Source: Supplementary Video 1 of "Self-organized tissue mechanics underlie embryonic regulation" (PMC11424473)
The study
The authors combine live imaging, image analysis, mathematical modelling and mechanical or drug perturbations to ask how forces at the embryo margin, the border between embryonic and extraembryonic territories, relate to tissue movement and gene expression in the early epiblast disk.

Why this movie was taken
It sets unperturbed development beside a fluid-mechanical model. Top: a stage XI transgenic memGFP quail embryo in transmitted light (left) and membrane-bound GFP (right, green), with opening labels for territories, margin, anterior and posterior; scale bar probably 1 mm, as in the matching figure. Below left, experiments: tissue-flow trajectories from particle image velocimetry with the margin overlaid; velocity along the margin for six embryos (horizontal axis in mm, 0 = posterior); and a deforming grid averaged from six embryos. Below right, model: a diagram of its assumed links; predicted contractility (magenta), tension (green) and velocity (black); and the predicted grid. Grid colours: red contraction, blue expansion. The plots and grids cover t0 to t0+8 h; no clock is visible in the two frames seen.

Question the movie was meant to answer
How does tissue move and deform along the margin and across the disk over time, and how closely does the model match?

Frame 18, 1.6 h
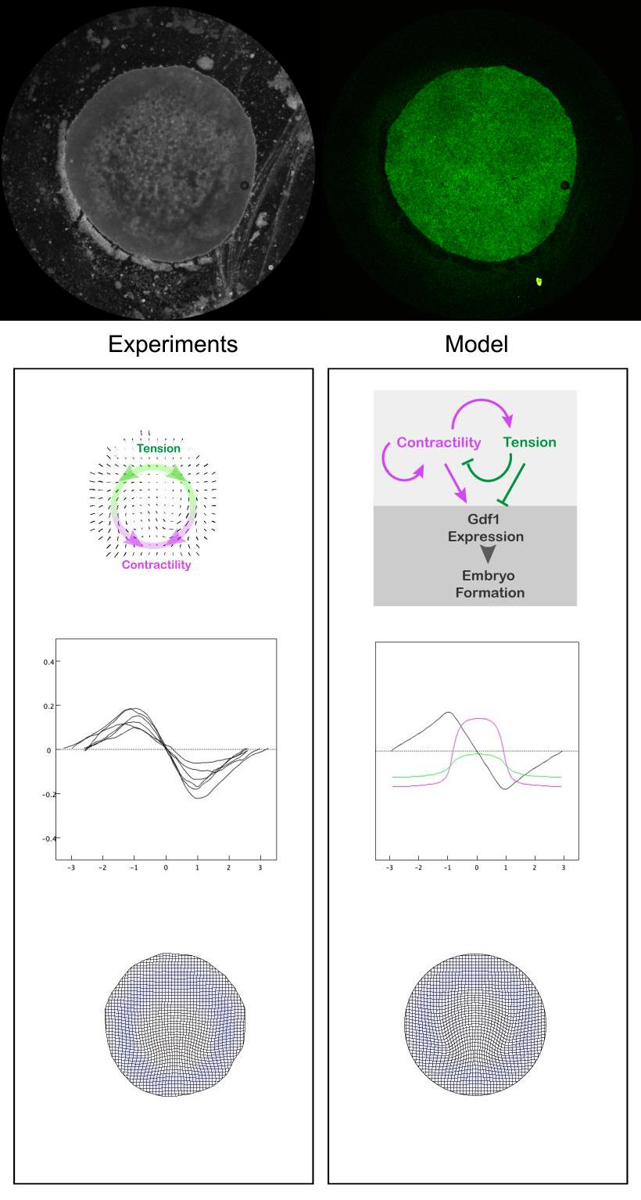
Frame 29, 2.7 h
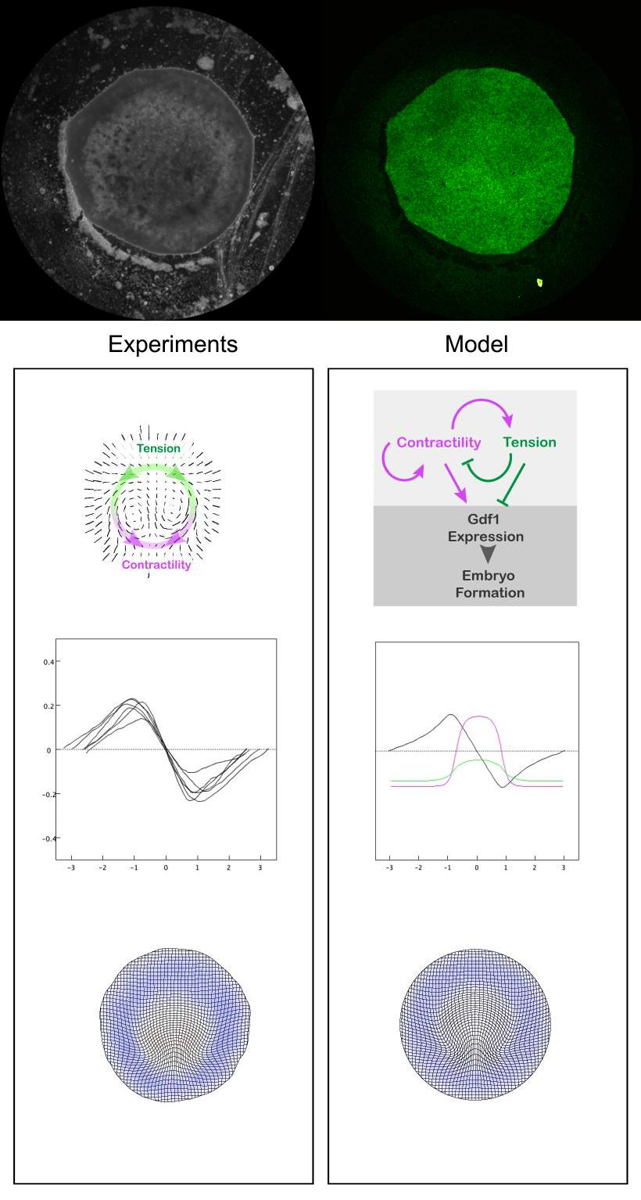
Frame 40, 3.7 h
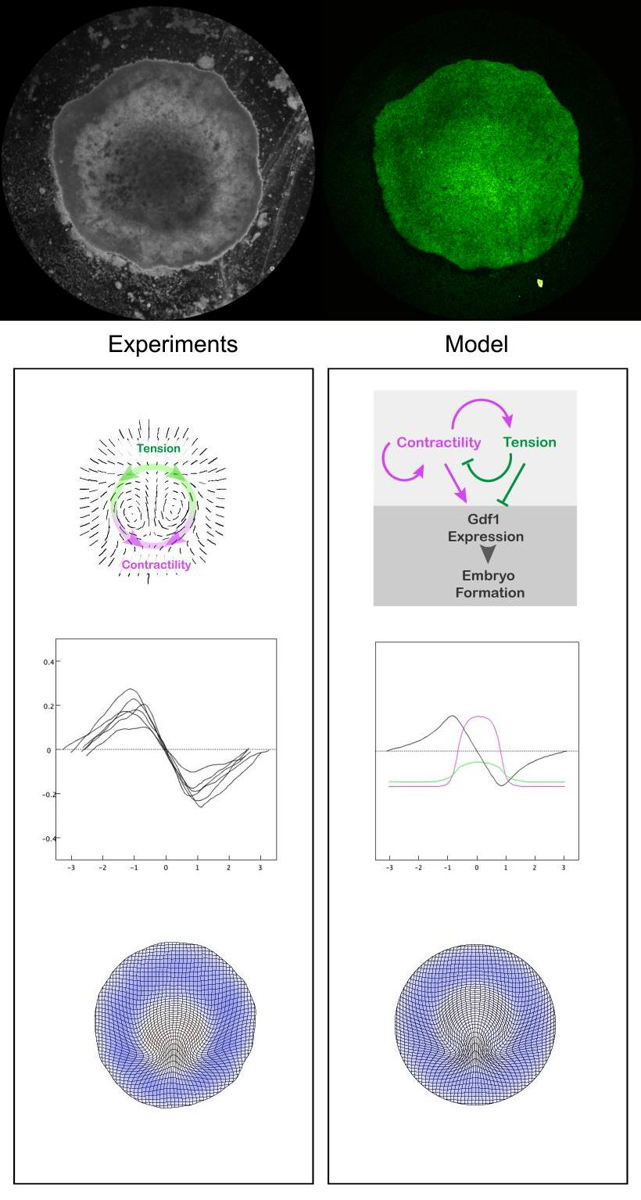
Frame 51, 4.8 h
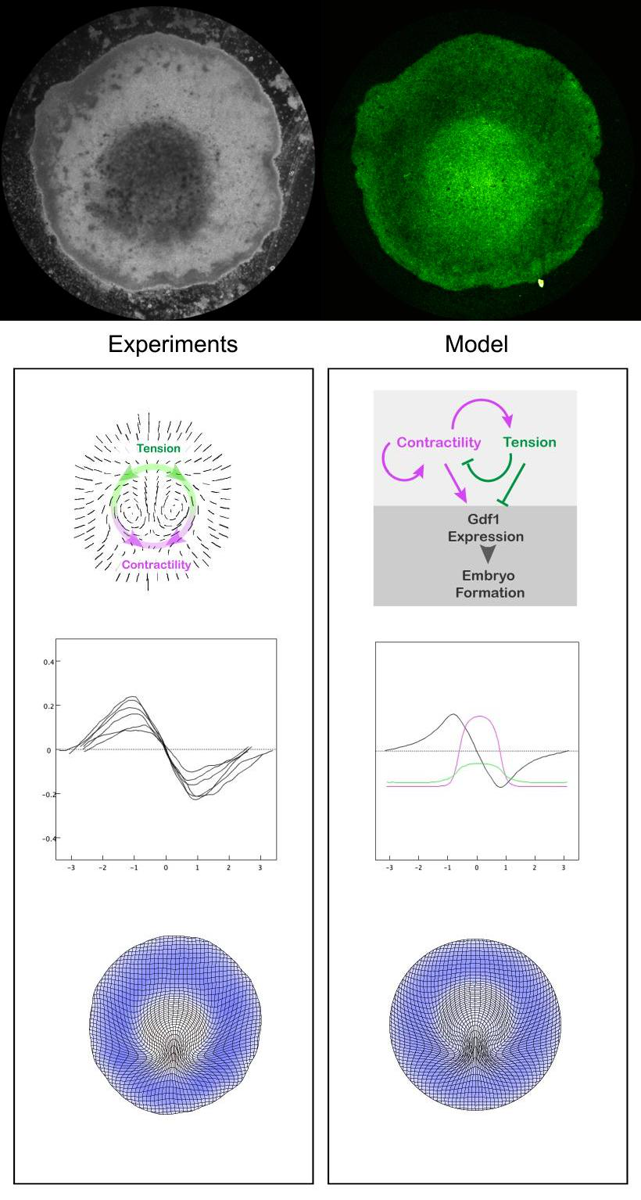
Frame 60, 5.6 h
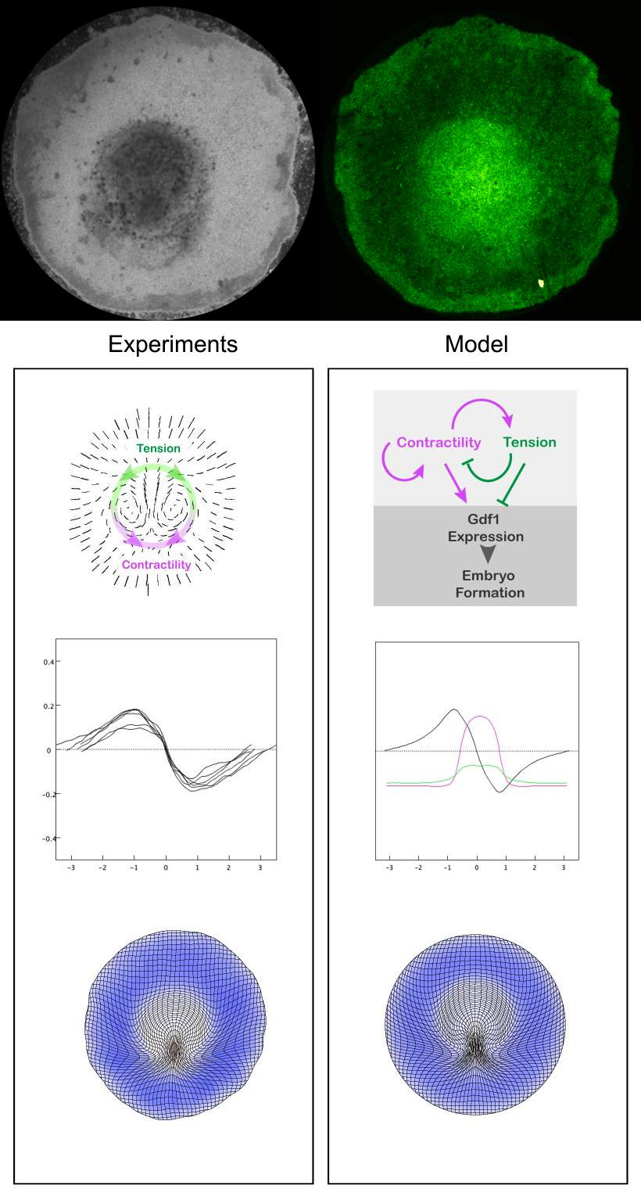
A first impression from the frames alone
Respreading, paired flow, optical inversion and memGFP centre-periphery contrast all begin within about an hour, like one tissue-wide switch. Seen: until about 2.7 h the edge draws in and the tissue is dull in transmitted light. Between about 2.7 and 3.7 h the edge advances, a bright annulus appears in the extraembryonic ring, and memGFP becomes centrally peaked. The earlier notes place paired flow at the same time. The notes couple only spreading and vortices. Inference: the edge regaining its grip may restore tension across the sheet, or re-seal the space under the blastoderm so fluid pressure and thinning resume. The whole epithelium may instead recover from handling or temperature. If edge tension gates the flow, the margin motor is less autonomous than the model implies. This is one embryo, so cause is open.

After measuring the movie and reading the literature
In one embryo, paired flow precedes edge respreading
In one filmed quail embryo (1 of 1 with raw images of the whole process) the swirling flow that builds the body axis is already over half strength, measured relative to the flanks, while the rim is still drawn in, so the changes look like an overlapping sequence and not one switch, but a second embryo shows this order less clearly.

The needed causal tests (raw data for the six embryos, edge detachment, puncture, thickness) cannot be run here, and the one repeat that could be checked does not clearly show the same order. What follows rests on one raw embryo.

That embryo does pass from a drawn-in, evenly green disc to a spreading one with a bright extraembryonic ring and a green-rich centre. The first six frames are one held image. The disc then loses 11-13% of its area, with a minimum at frame 30, and is twice its starting area by frame 58. The averaged grid below it expands from the outset (1.27x against 0.89x at frame 30), so the lower panels are not this embryo's clock.

Optical flow in both channels shows the axis moving forward relative to the flanks from about frames 18-20, at 56-62% of maximum by frame 30 when the edge stands still. Artificial shrinkage does not mimic this, and imposed paired flow is recovered within about 10%. Edge advance reaches half strength at frame 33, and ring brightness and green contrast at about 37. Several measures narrow the gap: flow along the margin in the fixed image frame starts only at frames 26-28, edge retraction slows from frames 20-25, central green rises from 20-23, and the centre expands at frames 8-14. I therefore claim an overlapping sequence without a shared onset, and not a long lead.

In other movies, two of seven intact or hair-bearing embryos retract before spreading. In the untreated one, weak posterior convergence precedes the turn at about frame 33 but strong flow appears only at 39. One H1152 embryo spreads without retracting and with almost no paired flow; one calyculin A embryo shrinks with impaired flow. One hair-bearing embryo has margin motion while barely growing. Spreading is thus not sufficient for flow.

My reading, inferred, is a contest between sheet contractility and edge traction, with warming or handling recovery as a possible shared contributor. It agrees with published chick work: replaced edges take 1-2 h to flatten, and embryos prevented from spreading still gastrulate. The source paper treats epiboly tension as opposing contraction and plots, without comment in the passages read, an early whole-margin contraction in a control.

A drawn-in edge may still bear tension, thickness was not measured, integrated fluorescence is not conserved, and transmitted-light inversion cannot be checked elsewhere. The changes are real but ordinary in kind, and the edge gate is not supported.

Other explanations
1) Edge traction gates the flow (first reader). For: temporal overlap; in the Video 2 control the strong flow follows the turn; the lab-frame margin flow in the filmed embryo starts close to the turn. Against: axis-lateral flow leads in the filmed embryo; H1152 spreads with little paired flow; epiboly-blocked chick embryos gastrulate; the source paper has edge tension opposing contraction. A drawn-in edge is not proven detached, so a tension threshold below net advance stays open. About 15%.
2) Common recovery from handling or temperature. For: TL dulling and edge retraction from the first moving frames; imaging at 38 °C after handling; detached chick edges take 1-2 h to flatten. Against: staggered onsets; no temperature record; 5 of 7 other embryos show no retraction. About 35% as a contributor; compatible with the best explanation.
3) Re-sealing and sub-blastodermal fluid pressure. For: TL edge band falls 107 to 60 for about 12% area loss, more than area explains. Against: ring contrast mostly lags flow and edge; no depth data. About 10%, untested.
4) Display, focus or clock artefact. For: integrated GFP is not conserved; 6 held frames. Against: stable off-embryo background; motion agrees in two channels. Under 3% for edge and flow; possible for absolute GFP levels.

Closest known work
Nearest: PMC12137940 (passages opened), chick: the balance of extraembryonic epiboly and embryonic myosin contraction sets embryo size, and confined embryos without epiboly still gastrulate. It already answers the gating question. Left as new: only the retract-then-spread order, with flow ramping in a drawn-in disc, in one quail embryo.
PMC9490332 (passages opened): detached HH6 chick edges reorganise and re-flatten over 1-2 h after replacement. Similar delay; deliberate detachment, later stage, no flow measured.
PMC10699781 (passages opened): epiboly and mesendoderm contraction as separate force processes; flow onset from a myosin instability.
PMC10241863 (passages opened): membrane tension needed for expansion; no timing against paired flow.
PMC13547755: passages returned gave only its reference list.
PMC11087055 (search abstract only): paired flows separable from streak morphogenesis.
The original six-embryo paper (reference 6) was not opened.

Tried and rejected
Reading the filmed embryo's flow onset from the lower panels: rejected, they come from other or averaged embryos and trajectory tails lengthen with time. Automatic digitising of the six velocity curves failed (constant value from fixed pixels), so margin speed in the six embryos was not measured. Second-harmonic vortex index: noisy after frame 34; support only. Late posterior strain in TL (frames 44-48, 70+) disagrees with GFP, for an undetermined reason; not used. Fluorescence conservation as a thickness test: rejected, integrated GFP nearly doubles. Automatic scale-bar detection returned nothing, so speeds stay in pixels. Video 2 anterior strain has outliers at frames 3 and 11.

